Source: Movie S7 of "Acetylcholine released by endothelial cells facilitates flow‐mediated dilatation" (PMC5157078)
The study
The authors image calcium in large fields of endothelial cells in intact rat arteries, cut open and pinned flat with the lumen side exposed (en face), and test which signalling mechanisms take part in the response to fluid flow.

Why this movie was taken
It belongs to control experiments on TRPV4 channels. Carotid arteries from rats killed with pentobarbital sodium (Pentoject) are exposed to the selective TRPV4 activator GSK1016790A at 30 nM (label "30 nM GSK"); this movie concerns prolonged exposure. Cells are loaded with the calcium dye Cal-520. Grey is a single averaged fluorescence image, used as a fixed background showing the cells. Green is frame-to-frame change in fluorescence (sequential subtraction), so it marks where calcium is changing, not its absolute level. Wide-field imaging, acquired at 10 Hz according to the methods. Single panel after a title card; a clock in seconds is printed at top right, reading about 597 s at the end. Scale bar 50 µm.

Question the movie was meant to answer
What does calcium activity look like, within and between endothelial cells, during prolonged TRPV4 activation?

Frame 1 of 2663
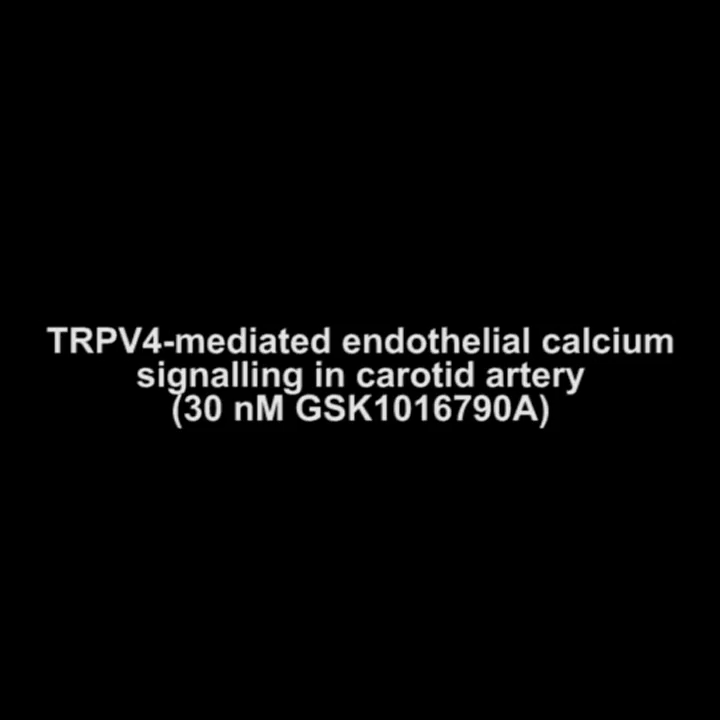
The system is the endothelium of a rat carotid artery, a single sheet of flat cells that normally faces flowing blood. Its cells turn chemical and mechanical cues into calcium signals, which in other work drive nitric oxide synthesis and open calcium-activated potassium channels, relaxing the underlying smooth muscle. Calcium can enter from outside through channels such as TRPV4, a calcium-permeable cation channel in the plasma membrane, or leave the endoplasmic reticulum through IP3 receptors. Pumps then clear it, and gap junctions may let neighbours share signals.

Here GSK1016790A opens TRPV4 directly, without needing flow. The experiment therefore probes what sustained channel opening does: whether calcium changes stay as small spots of influx, grow into waves crossing a cell, or spread between cells. Entry through TRPV4 could also recruit store release, so the activity need not be influx alone. Because Cal-520 is displayed as frame-to-frame change, a cell holding steadily high calcium would look quiet.

This frame is only the title card, naming the artery and the 30 nM dose. It shows no endothelial cells or calcium signal, so the tissue's resting activity and its response to the drug cannot yet be judged.

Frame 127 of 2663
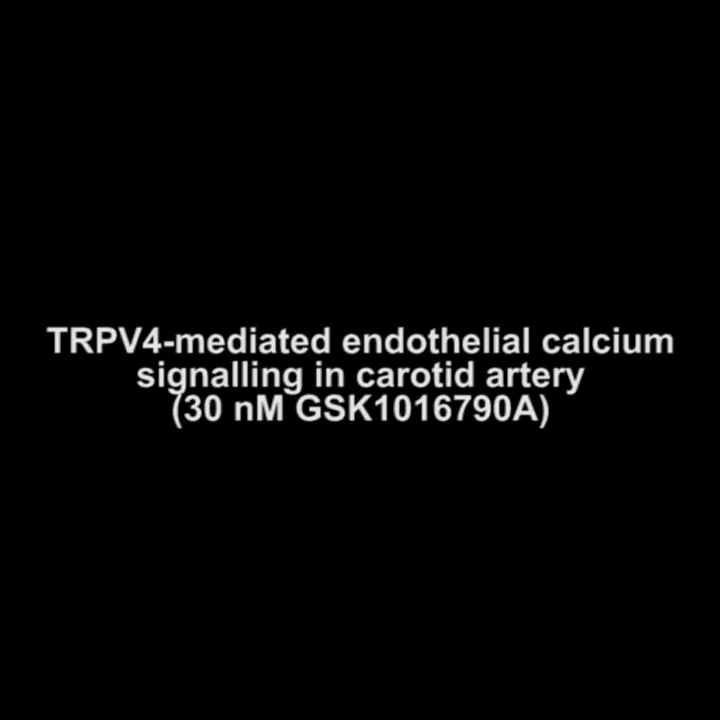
The endothelium is still out of view: the title card has stayed up throughout this interval, so no cell, calcium event or drug response has been shown. The absence of signal here is not quiescence of the tissue, and these frames do not count as a baseline or as a delay before TRPV4 opens.

When the cells appear, the most informative features will be where each calcium change starts and how far it travels. Brief, fixed spots would fit local entry through TRPV4 clusters; a front crossing a cell would suggest that calcium release from the endoplasmic reticulum is amplifying the entry; and neighbours firing in sequence would suggest coupling, although cells exposed to the same drug could also fire close together by chance.

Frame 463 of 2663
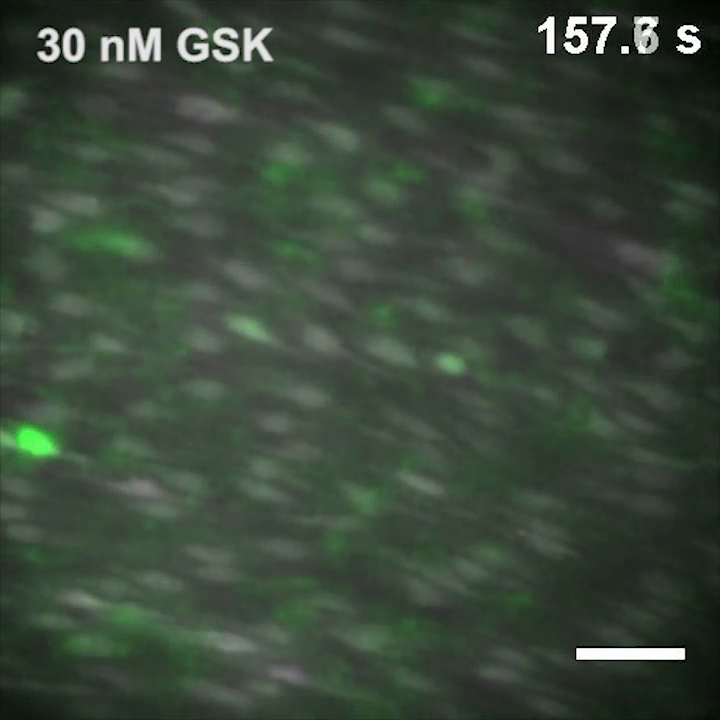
The endothelium moves from near-quiescence to a slow calcium rise shared across the sheet as GSK1016790A takes effect. From 92 to about 111 s, before the drug label appears, the elongated, aligned cells show almost no calcium change. Faint, isolated changes show by 124 s, and from about 130 s nearly every part of the sheet is gaining signal, even where no discrete event is visible. This shared rise probably reports calcium entering as more TRPV4 channels open. In rat mesenteric endothelium the same activator gives local events, then a slow cell-wide rise that needs external calcium (PMC6692577). Out-of-focus light could hide single cells that do not join in.

Stronger, staggered events ride on this rise, so cells also differ in how readily they fire. Some patches cover only part of a cell, others the whole cell body. At about 152 s the first short fronts travel: one covers roughly 50 µm along the cells in 4 s, near 13 µm/s, before fading. That is faster and more directed than the background rise, so entry has probably begun to trigger store release in a few cells, although influx alone is not excluded.

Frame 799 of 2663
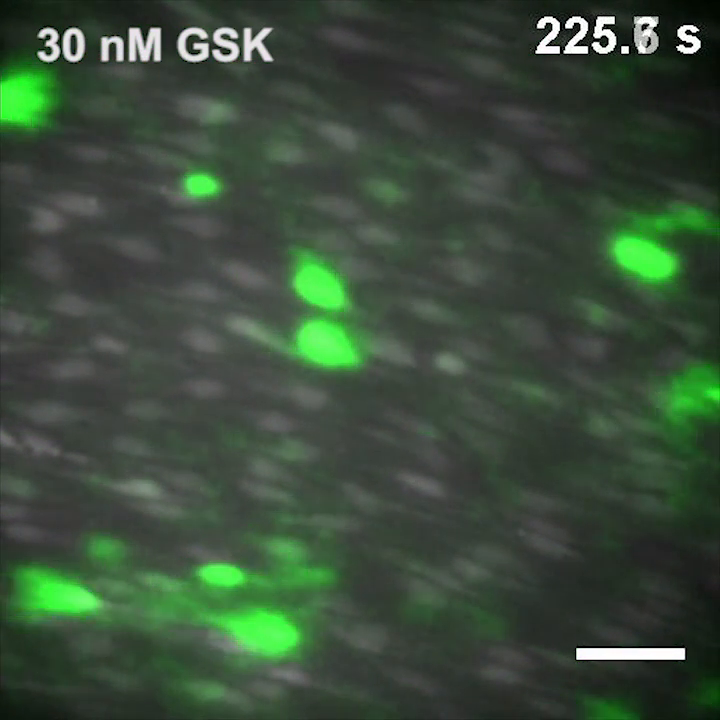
TRPV4 activation has now carried the endothelium from a slow shared calcium rise into travelling waves. From about 164 s strong fronts run along the cells: one starts within a row and by 167.6 s has become two fronts about 90 µm apart, moving in opposite directions; another covers about 35 µm in 3 s, near 12 µm/s. By 175 s a front spans several side-by-side cells. At any moment only about 5–17 patches are strong, yet by 225 s the waves have together swept roughly four-fifths or more of the sheet, so recruitment is widespread but staggered.

Orderly advance through several cells favours relay over chance firing of equally sensitive neighbours. In rat mesenteric endothelium, waves evoked by this activator need filled stores and IP3 receptors as well as TRPV4 entry (PMC6692577), and the same probably holds here, with gap junctions or a released messenger carrying the signal on.

From about 195 s many cells between waves are losing signal rather than merely looking quiet: a cell rises within 2–3 s as a front arrives, then falls for about 10–12 s, as expected if pumps clear calcium after each wave. The slow shared rise has therefore given way to cycles of surge and clearance.

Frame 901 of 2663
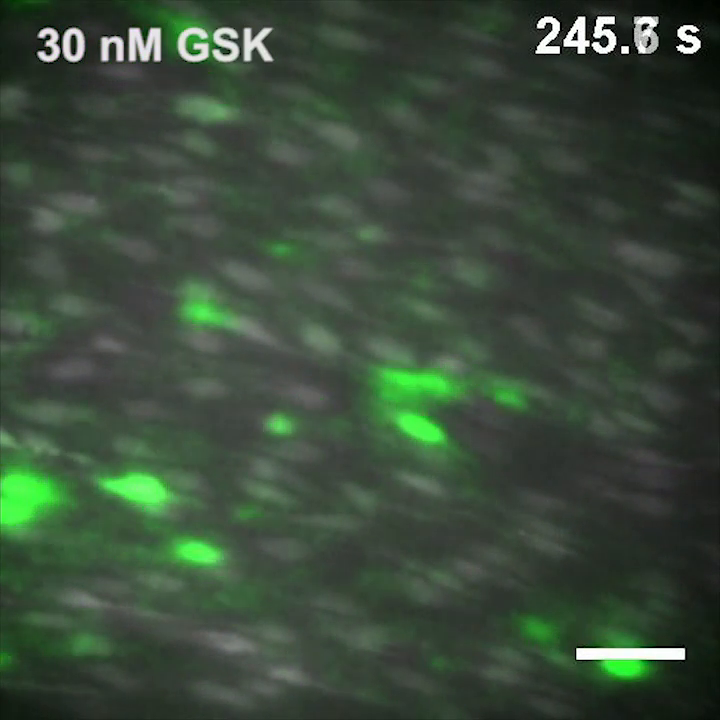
The endothelium keeps passing calcium waves from cell to cell, but the sheet as a whole quietens for about 10 s. One multicellular front can be followed without a break from 227.6 to 235.6 s: it covers about 120 µm, near 15 µm/s, sometimes as a curved band of side-by-side cells, and then nothing continues it. The adjacent pair seen at 225 s is followed by progressively fainter patches on the same side, a second wave dying out.

Fixed, isolated TRPV4 influx would not advance this way. Entry probably triggers store release in a few cells, then IP3 or calcium crossing gap junctions, or released ATP, recruits neighbours. Cells behind each front lose signal for about 10 s, so the rise is quick and the recovery slow.

Strong activity is lowest near 234 s, while much of the sheet is still losing signal; new fronts then build again by 244 s, mostly in other rows. Because the activator is still present, recovery of recently active cells is a more likely cause of the dip than loss of the stimulus.

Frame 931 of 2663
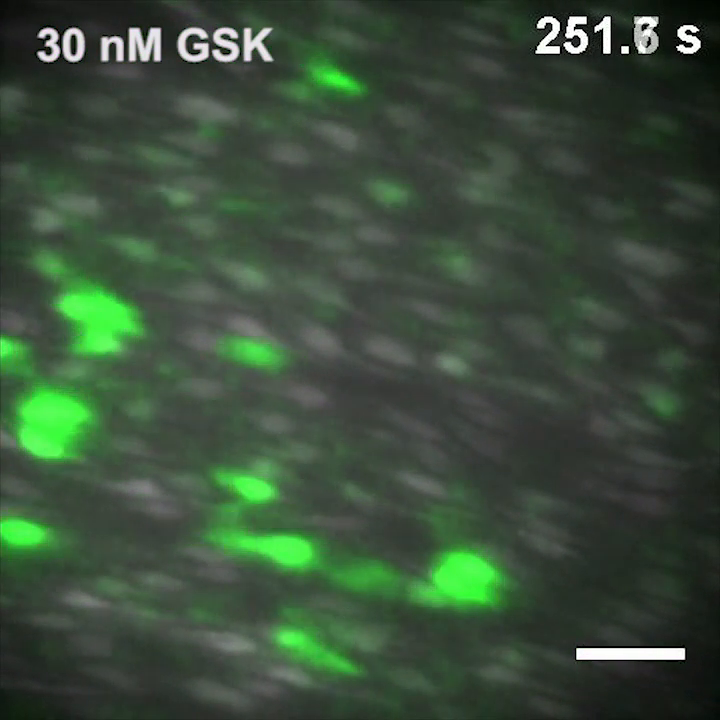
The endothelium is carrying several calcium waves at once. One enters from the edge of the view and advances about 40 µm in 3 s; another, starting at about 247.6 s, covers roughly 75 µm by 251.6 s, crossing more than one cell at close to 20 µm/s.

Each of these fronts keeps its strength or grows as it travels, so cells probably regenerate the signal: TRPV4 entry primes IP3 receptors, and released calcium triggers the next release, with gap junctions or ATP bridging cell borders. Two fronts near the middle of the sheet approach each other, are almost touching at 248.6 s and have nearly gone a second later. That suggests each met cells just activated and refractory, although both could simply have died out. Near the edge, new surges follow earlier ones within seconds, so any such refractoriness may be short or local.

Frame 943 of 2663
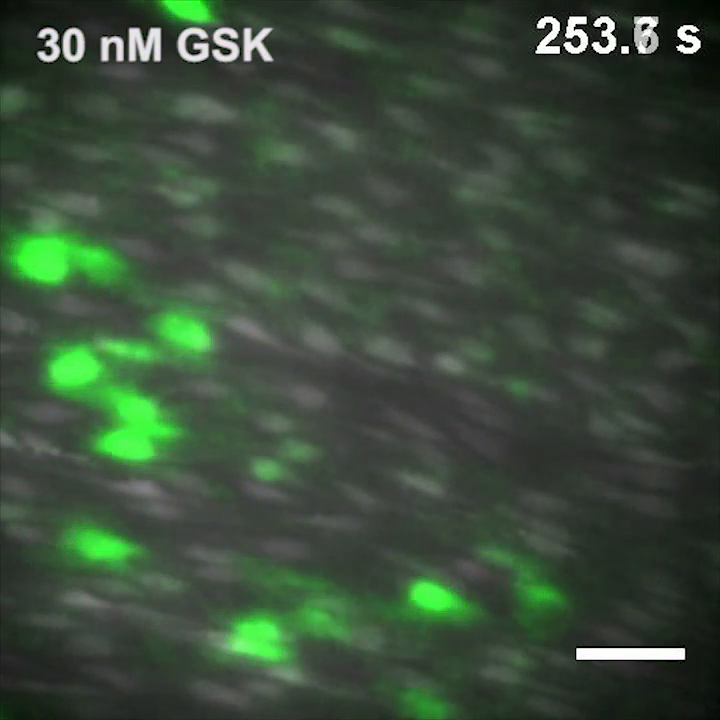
The endothelium keeps carrying many calcium fronts at once, and they run mostly along the cells' long axis but in both directions. Over these 2 s, one front near the edge advances about 35 µm along a row of cells, and another beside it goes a similar distance, while a third heads the opposite way at about the same speed. This argues against drug washing across the sheet as what sets the fronts' direction, and points to separate initiation sites, probably with IP3 receptors regenerating the signal.

At 35 µm, a single front could still lie within one elongated endothelial cell, so some of this travel may be intracellular. By 253.6 s, though, a chain of active patches runs across the cells' short axis, favouring side-to-side recruitment, though its links may be separate fronts arriving together. Elsewhere a strong front becomes faint and diffuse, and two patches disappear, so propagation can fail, perhaps where neighbours are refractory or poorly coupled.

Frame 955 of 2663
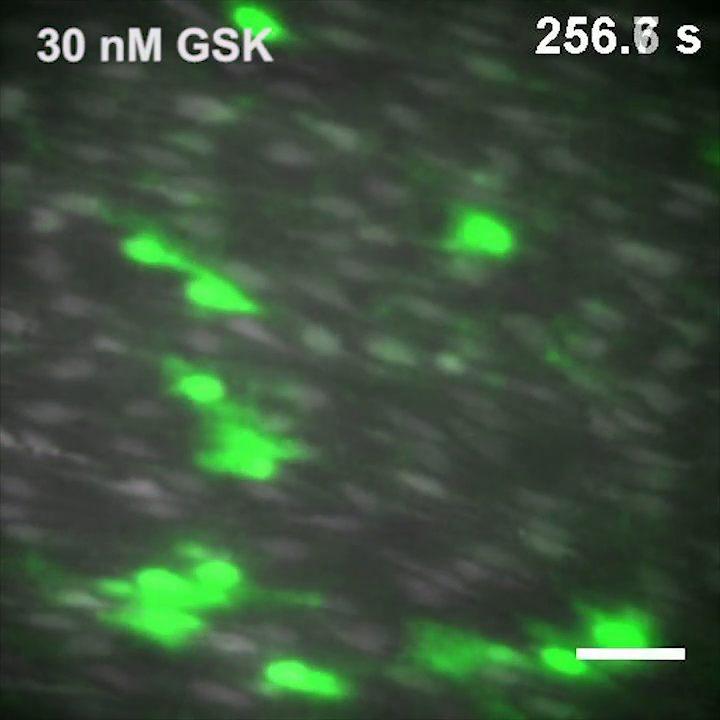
The endothelium now carries a broad calcium front through several side-by-side cells. The middle and lower part of the chain seen at 253.6 s advances roughly 55 µm along the cells' long axis in 3 s, near 18 µm/s. Its active patches stay nearly in step, so they look more like one coupled front than fronts arriving together by chance. Gap junctions or released ATP could keep neighbours aligned while IP3 receptors probably regenerate the signal within each cell.

Below it, fronts approach from opposite directions and by 256.6 s form a compact group of strongly active cells. Their calcium rises overlap here, but whether refractory cells then stop both fronts is not yet visible.

In a quieter region, one cell is faintly active at 255.6 s and strong a second later, with no visible front leading to it. It probably initiated its own surge, perhaps when TRPV4 entry reached the threshold for store release, although entry alone remains possible.

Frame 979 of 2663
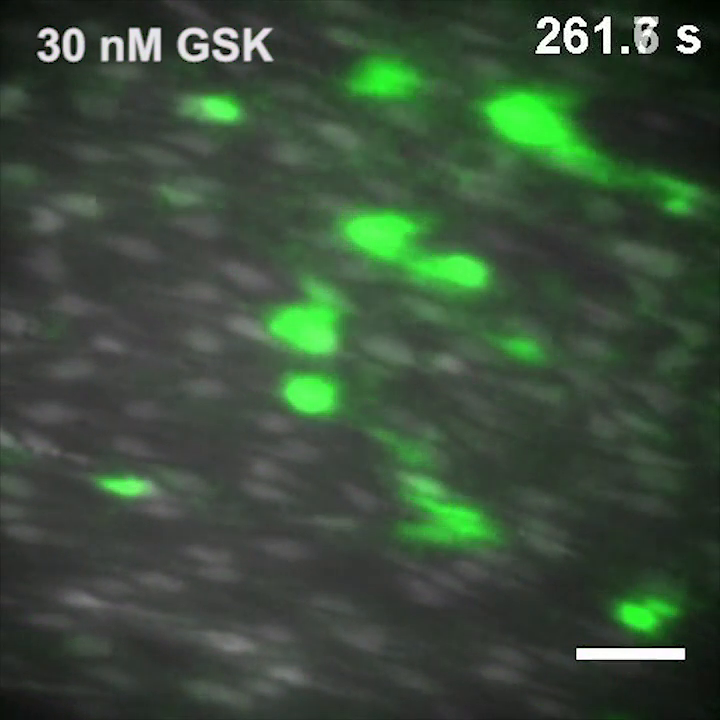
The broad front keeps regenerating as it crosses the endothelium. Its lowest part travels about 100 µm more in 5 s, near 20 µm/s, through more than one cell. Higher up the chain, the leading patches fade, but a new active cell appears just behind them and its front advances at a similar speed, while a faint patch between rows strengthens as it moves. The front is therefore patchy and can be renewed after local failure, probably because IP3 receptors re-amplify a weak signal.

Where opposing fronts met, activity mostly subsides within a second, but a front emerges and runs about 50 µm to the edge of the view. That weakens the earlier idea of mutual extinction, though the fronts may have used different neighbouring cells.

The self-starting cell now looks like an initiation site: a front leaves it one way for about 50 µm before fading, and others then head the opposite way from nearby, perhaps after delayed recruitment of neighbours.

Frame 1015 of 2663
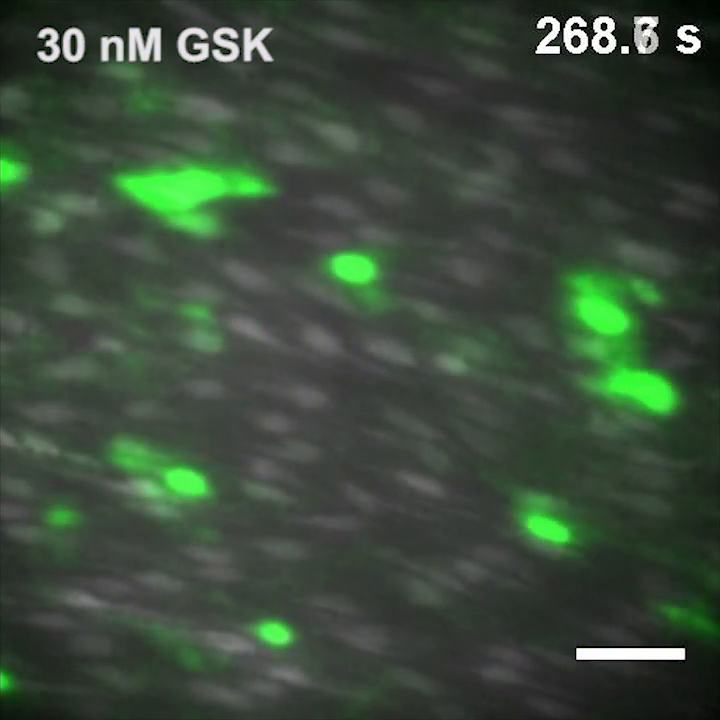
The endothelium passes through a brief lull and then rebuilds its calcium activity. Strong fronts are common at 262.6 s, but by 265.6 s only a few small or weak ones remain; at 267.6–268.6 s strong surges return, mostly in other cells. This may be a group of recently active cells recovering together while TRPV4 entry continues to prime them, though chance overlap of independent waves could also produce it.

One surge is not a new start. A front leaving the middle of the sheet travels about 95 µm along the cells in 7 s, near 14 µm/s. It weakens at 265.6 s, then becomes large and strong, supporting local re-amplification, probably by IP3 receptors. Two nearby fronts run the opposite way and fade after 40–50 µm.

Behind them, a faint patch seen at 265.6 s advances into recently active territory and strengthens by 268.6 s. Any refractoriness there therefore lasts only seconds, unless different cells are carrying this front.

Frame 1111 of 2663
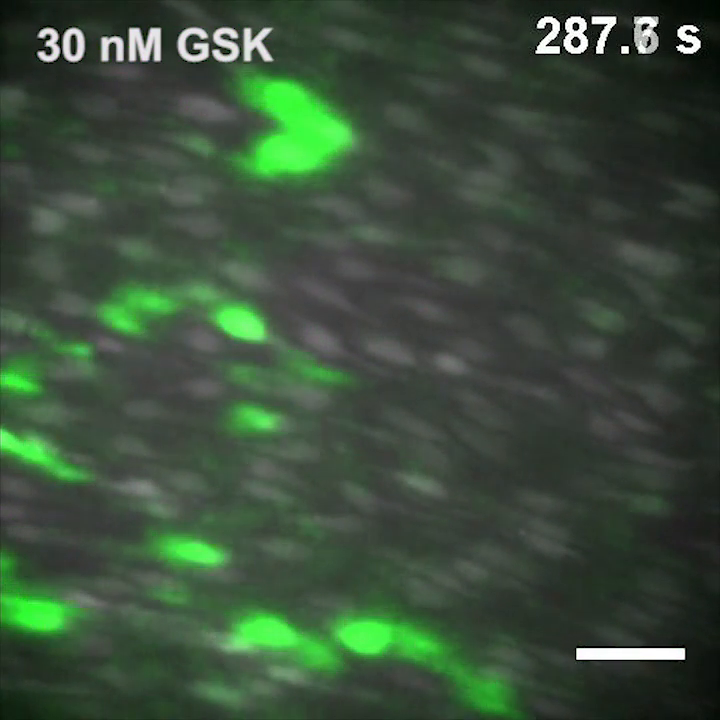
The endothelium waxes and wanes but sustains its calcium waves, with two fronts each crossing several cells and then meeting. One enters as a group of side-by-side cells at 271.6 s and covers about 175 µm by 281.6 s, near 18 µm/s, narrowing to one compact cell; the other runs the opposite way along nearby rows for about 150 µm. The steady speeds fit a wave that each cell regenerates, probably through IP3 receptors. At 279.6 s they merge into one broad cluster; afterwards only a streak and a compact patch go on, and both fade within about 4 s. That is what refractory cells behind each front would do, though simple failure would look similar.

By 284.6 s activity falls to one strong front and several faint patches. That front then advances about 50 µm and widens into a wedge across adjacent rows, its centre leading, as expected if cells recruit neighbours sideways. At 287.6 s many strong surges also return in the half of the sheet with faint patches, while the other half stays quiet. The rebound is therefore regional, arguing against synchrony across the whole sheet; local recovery while TRPV4 entry continues is one possible cause.

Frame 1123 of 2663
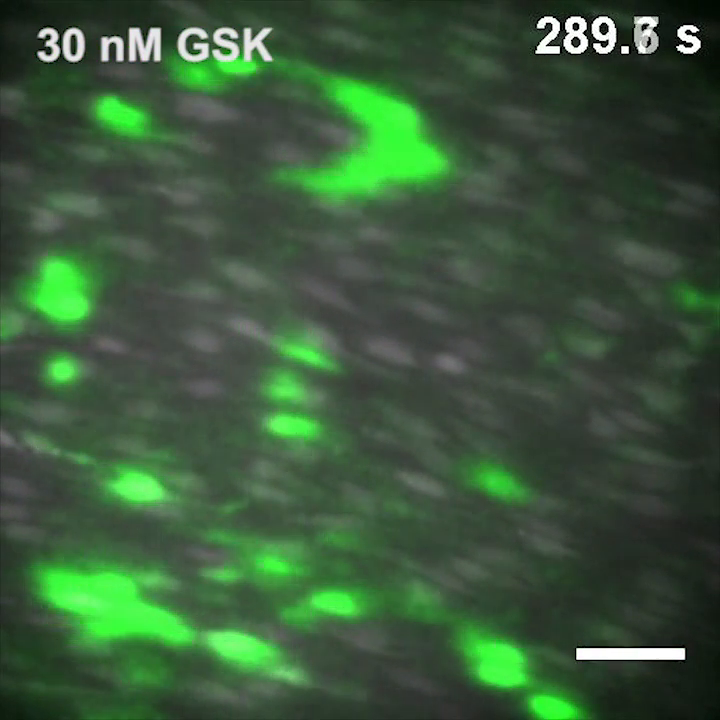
The endothelium now shows waves spreading outward in opposite directions, which points to discrete initiation sites. An arched group of active cells splits into two fronts, each travelling about 30 µm in 2 s, one each way along the long axis. Their shared origin is inferred. A local TRPV4-driven trigger, then relayed by IP3 receptors, would fit this pattern.

The wedge grows into a crescent whose tip advances about 50 µm, near 24 µm/s. Its arms trail and span more rows, while cells inside the curve stop changing. This fits sideways recruitment lagging travel along the cells, probably because crossing rows requires extra junctional or ATP-mediated steps. Behind it, a faint patch strengthens as it runs the opposite way, so nearby cells can still respond.

Near the edge, incoming activity swells across adjacent cells. The quieter half gains two isolated surges, with no visible front leading to the inner one, so it was not uniformly unresponsive.

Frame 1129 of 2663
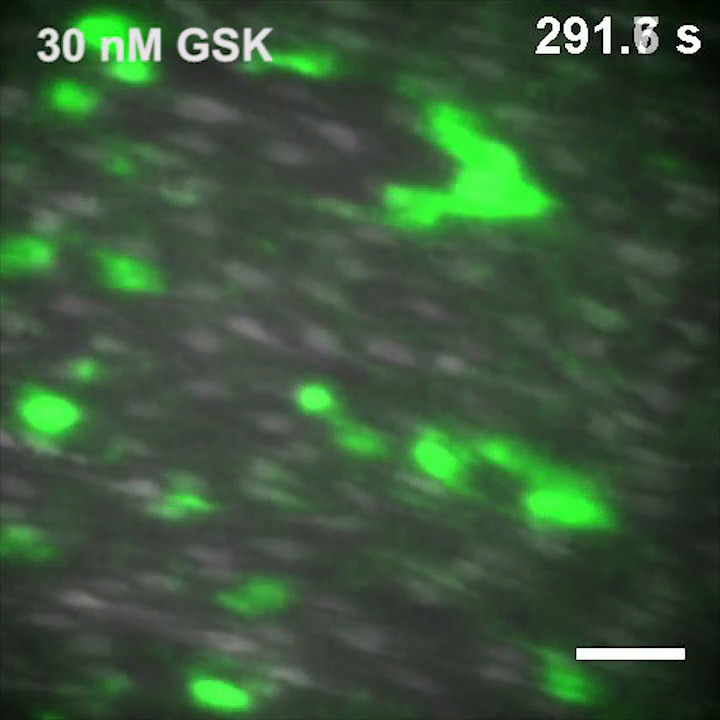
The endothelium reaches its strongest activity of the recording, with about 8% of the view rising at once near 290–291 s, and it sustains a large wave in a nearly steady form. The crescent's tip advances another 50 µm in 2 s, about 25 µm/s, and its arms keep pace, so it still spans roughly 55–60 µm of side-by-side cells while those behind stop rising. This refines the previous note: lagging sideways recruitment may have shaped the crescent, but its arms now seem to advance along their own rows. Sideways gain and loss are roughly balanced, probably because IP3 receptors renew the signal in each row while coupling aligns them.

Initiation is clearer elsewhere. A compact active group near the edge divides into two patches about 45 µm apart, moving in opposite directions. The isolated inner surge in the quieter half does the same: it strengthens, and by 291.6 s active cells lie on both sides of its origin, about 65 µm apart. TRPV4 entry may trigger such foci. Meanwhile the large incoming swell collapses within a second or two, showing that strong recruitment need not persist.

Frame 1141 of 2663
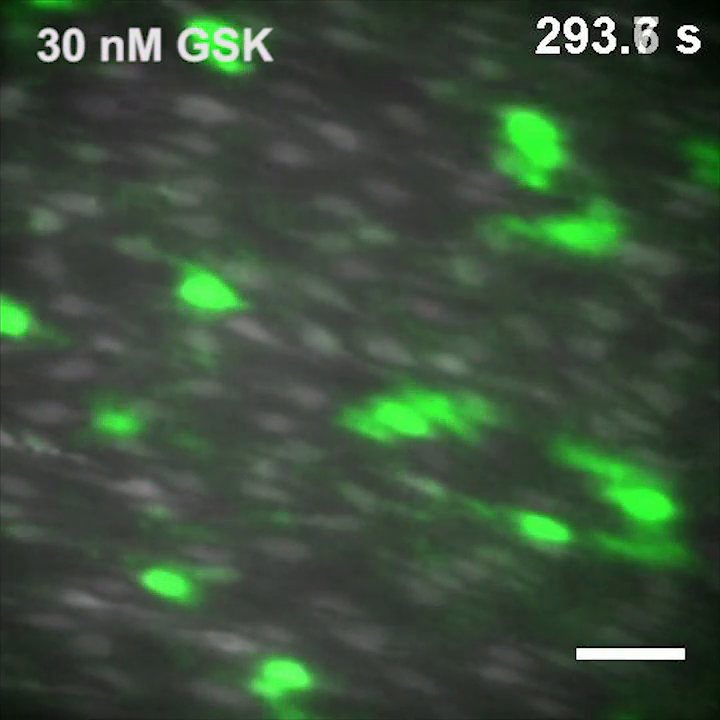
The large coupled wave breaks up, so the near-steady form in the last note was only transient. Within a second the cells linking the crescent's two arms drop out, and by 293.6 s two separate fronts remain, their centres about 45–50 µm apart across the rows. The leading tip also slows, covering about 30 µm in 2 s (near 15 µm/s, down from 25). Neighbours ahead were probably poorly coupled or still refractory; each surviving row can apparently continue alone, which fits IP3 receptors renewing the signal within cells.

The isolated focus of the last note becomes an expanding ring: at 292.6 s active cells surround a quiet centre, and a second later its two sides are separate. One side merges with a small front coming toward it into a broad cluster near the middle of the sheet; the other runs on toward the edge across several rows. A single local trigger can thus recruit neighbours in all directions, though fastest along the cells.

Elsewhere, one front strengthens over roughly 35 µm, a second weakens over a similar distance, and a third travels the opposite way. Local excitability, rather than TRPV4 opening alone, therefore probably decides each front's fate.

